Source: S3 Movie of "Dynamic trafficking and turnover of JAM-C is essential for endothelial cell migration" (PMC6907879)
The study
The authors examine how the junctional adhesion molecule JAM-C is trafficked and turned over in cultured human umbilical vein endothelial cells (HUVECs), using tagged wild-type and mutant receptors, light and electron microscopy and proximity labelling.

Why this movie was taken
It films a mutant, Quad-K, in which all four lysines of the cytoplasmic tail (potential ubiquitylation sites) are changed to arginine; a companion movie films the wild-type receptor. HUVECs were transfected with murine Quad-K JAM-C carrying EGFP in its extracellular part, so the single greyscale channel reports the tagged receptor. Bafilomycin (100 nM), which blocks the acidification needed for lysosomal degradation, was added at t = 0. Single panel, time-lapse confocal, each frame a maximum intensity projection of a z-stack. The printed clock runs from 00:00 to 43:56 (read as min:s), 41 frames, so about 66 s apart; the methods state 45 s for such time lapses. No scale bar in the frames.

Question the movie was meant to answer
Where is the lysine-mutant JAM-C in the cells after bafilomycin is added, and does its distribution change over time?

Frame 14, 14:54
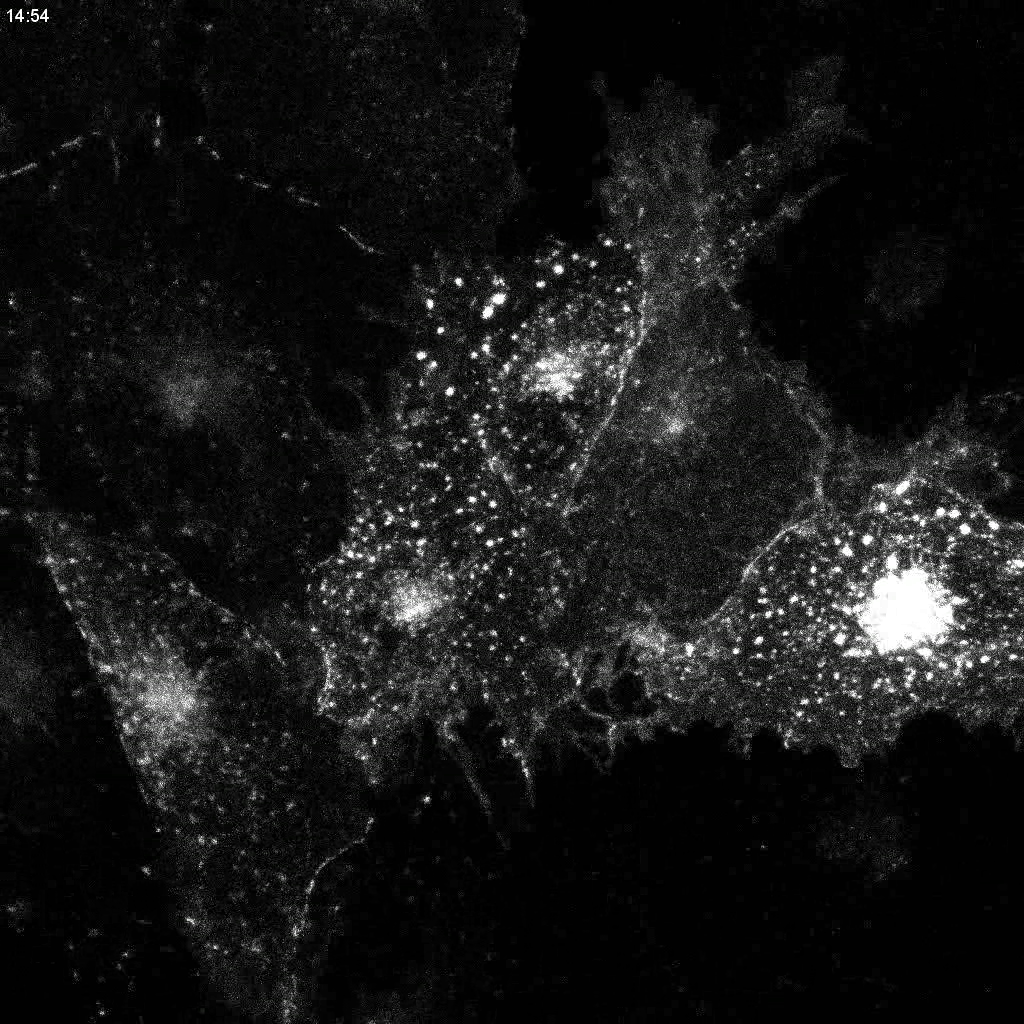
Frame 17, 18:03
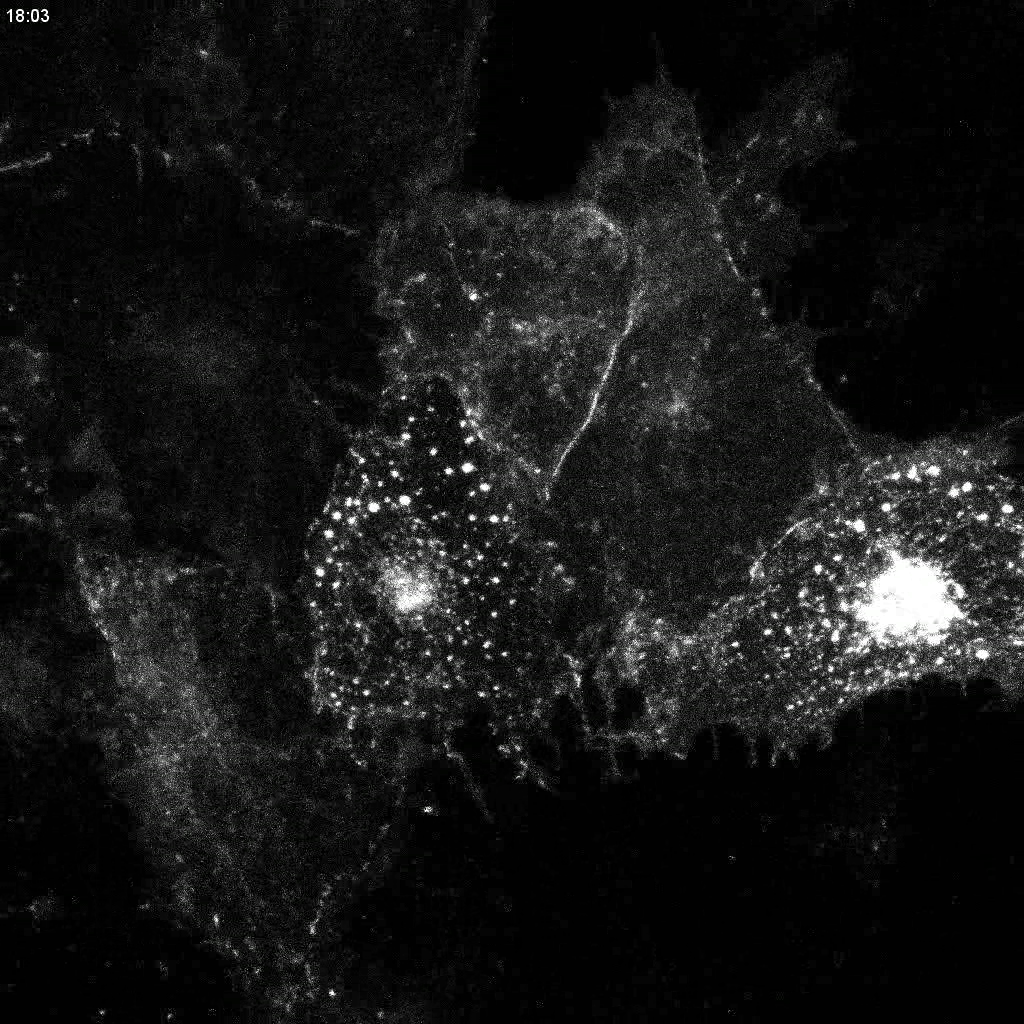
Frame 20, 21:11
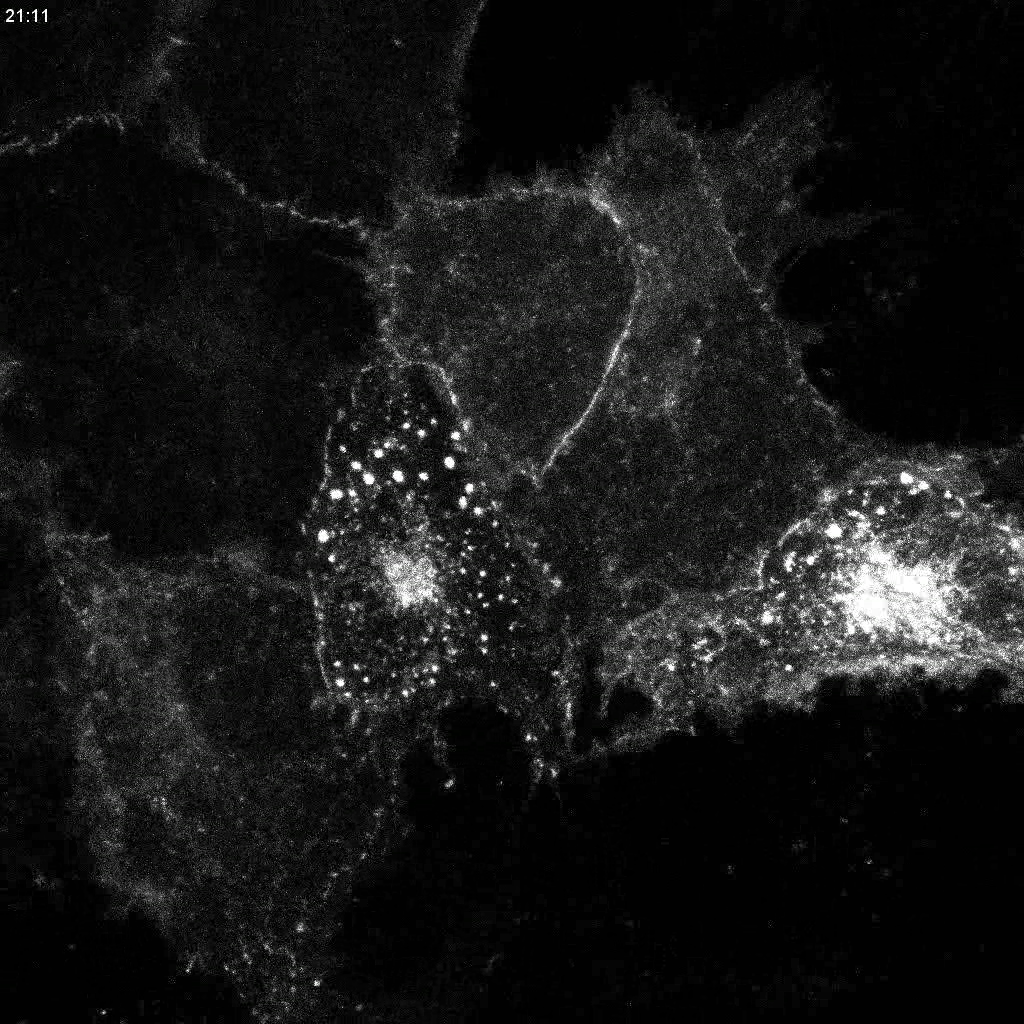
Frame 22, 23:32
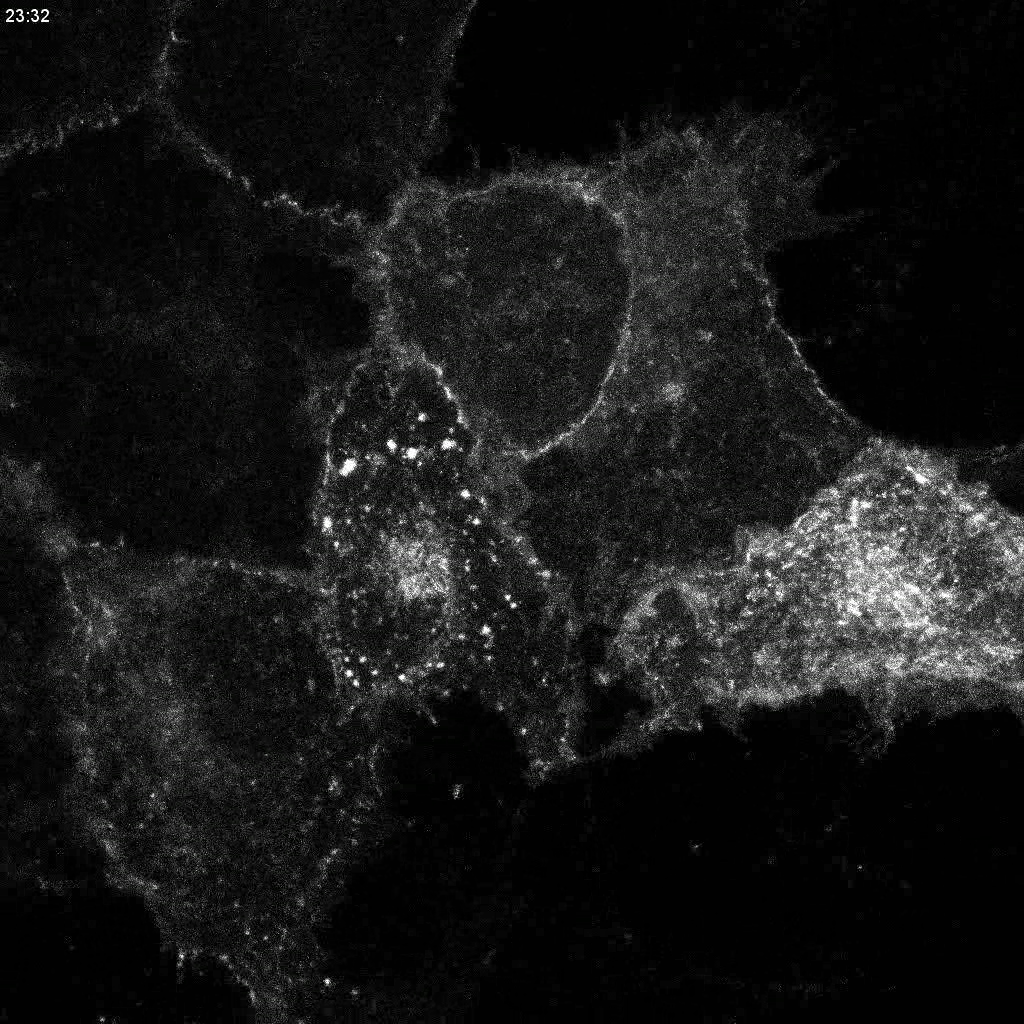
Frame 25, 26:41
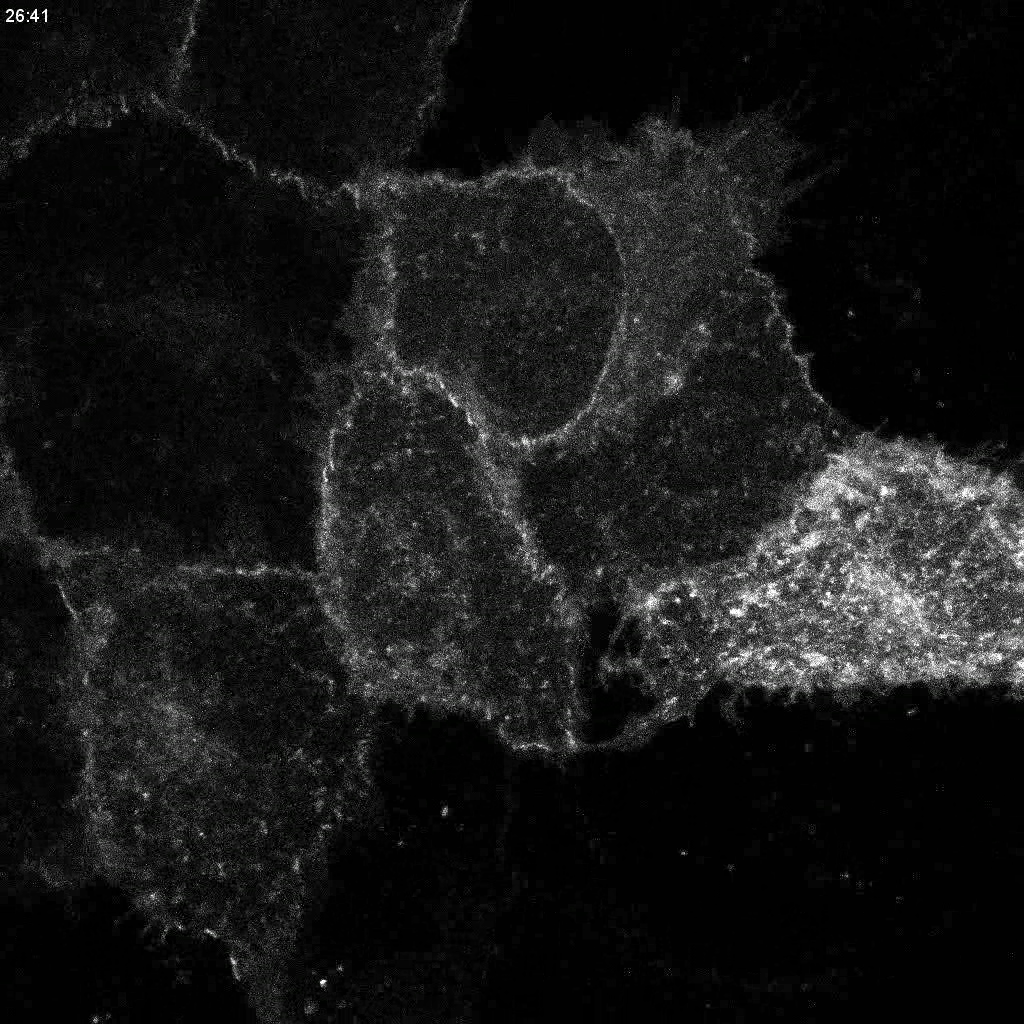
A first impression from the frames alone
The compact central pool disperses in the same few minutes as the vesicles vanish, cell by cell. Seen: the elongated cell's pool spreads into haze around 15:41-18:03 as its puncta thin; the V cell's pool is gone by 18:03 with its vesicles; the brightest cell's saturated pool frays at 21:11 and is dispersed by 23:32; the cell below loses pool and vesicles together between 23:32 and 25:53. Known: bafilomycin can perturb Golgi and recycling-endosome pH and traffic. Inference: pool and vesicles may be parts of one connected recycling compartment released together, or a whole-cell event (microtubule or Golgi reorganisation) may disperse both. Dispersal of a Golgi pool into the ER would also give an even haze and has not been excluded.

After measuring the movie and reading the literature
Central receptor store scatters as vesicles vanish
In one movie of bafilomycin-treated endothelial cells, in five of six measured cells the compact store of a mutant adhesion receptor beside the nucleus spread out within about three minutes of the bright vesicles disappearing, at times that differed between some neighbours.

What is untested comes first. No marker identifies the central store, no surface label shows where the receptor goes, and the mutant was not filmed without bafilomycin. The one proxy for delivery I could measure, brightness of the V cell's junction, went down, not up. Mechanism therefore stays inference.

What is seen is narrower. Endothelial cells expressing a JAM-C that cannot be ubiquitylated hold part of it in a compact store beside the nucleus. After bafilomycin the store and a crowd of round vesicles brighten, then both disappear. In all five cells named by the first reader the two half-losses fall within 3 minutes, in three of five within one frame: 15.9/16.0, 16.7/17.4, 16.9/15.6, 21.8/18.8 and 23.4/23.7 minutes for store/vesicles. A sixth cell does not fit: its store halves at 8.3 minutes with few vesicles. The cleanest pair is the V cell and the touching cell below, seven minutes apart in store loss; the lower stays full and sharp while the upper empties. Focus or bleaching cannot do that.

Several results count against a single connected compartment releasing together. Vesicles lead in two of five cells. The three early cells are barely separable in time. Diffuse signal rises lastingly in only two of five, briefly in two, and mean signal inside fixed outlines falls in four of five, although the whole field holds steady. Cell movement and maximum projection prevent a true balance.

The V cell and the cell below end flat and outlined, as surface label would look; the elongated and dim cells keep a haze sparing the nucleus, as internal membrane might. Edges remodel at release in two cells, and one clearly rebuilds a store. I favour a cell-autonomous return from recycling and trans-Golgi membranes, at about 50%, with cytoskeletal scattering, ER redistribution and coincidence remaining.

In wild-type cells with bafilomycin the one strong store persists. That is one cell in one movie, and the drug-free wild-type movies have no comparable store.

The paper knows the wave: Fig 5E plots vesicles per cell and prints stills in which the store spreads, the text says the mutant cycles between endosomes and surface, and the reviewer response says it enters pools 'en masse' and returns. The passages read do not time the store. That timing is the only addition, and it is modest. Golgi, Rab11, ER and surface markers in this assay would decide the rest.

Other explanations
1. Whole-cell cytoskeletal event (microtubule, actin or contractile) scattering Golgi/recycling membranes without necessary surface delivery: about 20%. For: edge retraction and lamellae in 2 of 5 cells. Against: round puncta vanish rather than only scatter. Untested: no cytoskeleton marker.
2. Golgi pool redistributing into the ER: about 12%. For: nucleus-sparing haze in 2 of 5, elongated and dim. Against: V and below look flat with no obvious nuclear hole; puncta loss needs a separate cause. Untested: no ER marker; my nucleus/cytoplasm ratio failed because cell edges crossed the discs.
3. Independent losses on a shared drug clock: about 12%. For: 2 of 5 gaps exceed one frame, right cell pool goes alone, early three cells cluster at 16-17 min. Against: below is late in both signals by 7 min.
4. Focus, bleaching or display artefact: under 2%. EGFP dequenching as lumenal pH rises could explain part of the brightening, not the dispersal. The rest is unassigned.

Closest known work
Nearest, opened: PMC6907879 (source). Same movie, same asynchronous vesicle wave, en masse entry and return stated. Left as new: only the measured timing of central-pool loss against vesicle loss (5 of 6 cells).
PMC5703614 (opened): V-ATPase inhibition in PC-3 cells enlarges recycling endosomes and Golgi signal at 24-48 h and impairs recycling; like the filling phase, opposite to release, fixed cells.
PMC12563051 (opened): bafilomycin delays EGF receptor endosome maturation without significant change in perinuclear clustering; no cell-by-cell pool dispersal in passages read.
PMC13408501 (opened): Golgi-associated recycling endosomes fill with cargo and detach, transport restarting on brefeldin washout; different trigger and cargo.
PMC12371084 (abstract only): TGN deacidification with Golgi fragmentation over hours.

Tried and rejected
Field-wide focus, bleaching and repeated frames: rejected. Nuclear-versus-cytoplasm haze ratio: discarded, edges crossed the discs. Junction gain at release: came out against. Mass conservation per cell: not supported in 4 of 5 fixed outlines. Same pool measure on wild type S2: no dispersal in its one clear pool, which it does detect. A combined script returned no output and was rerun as checks. Literature searches found no equivalent minute-scale discharge; they cover titles and abstracts only.

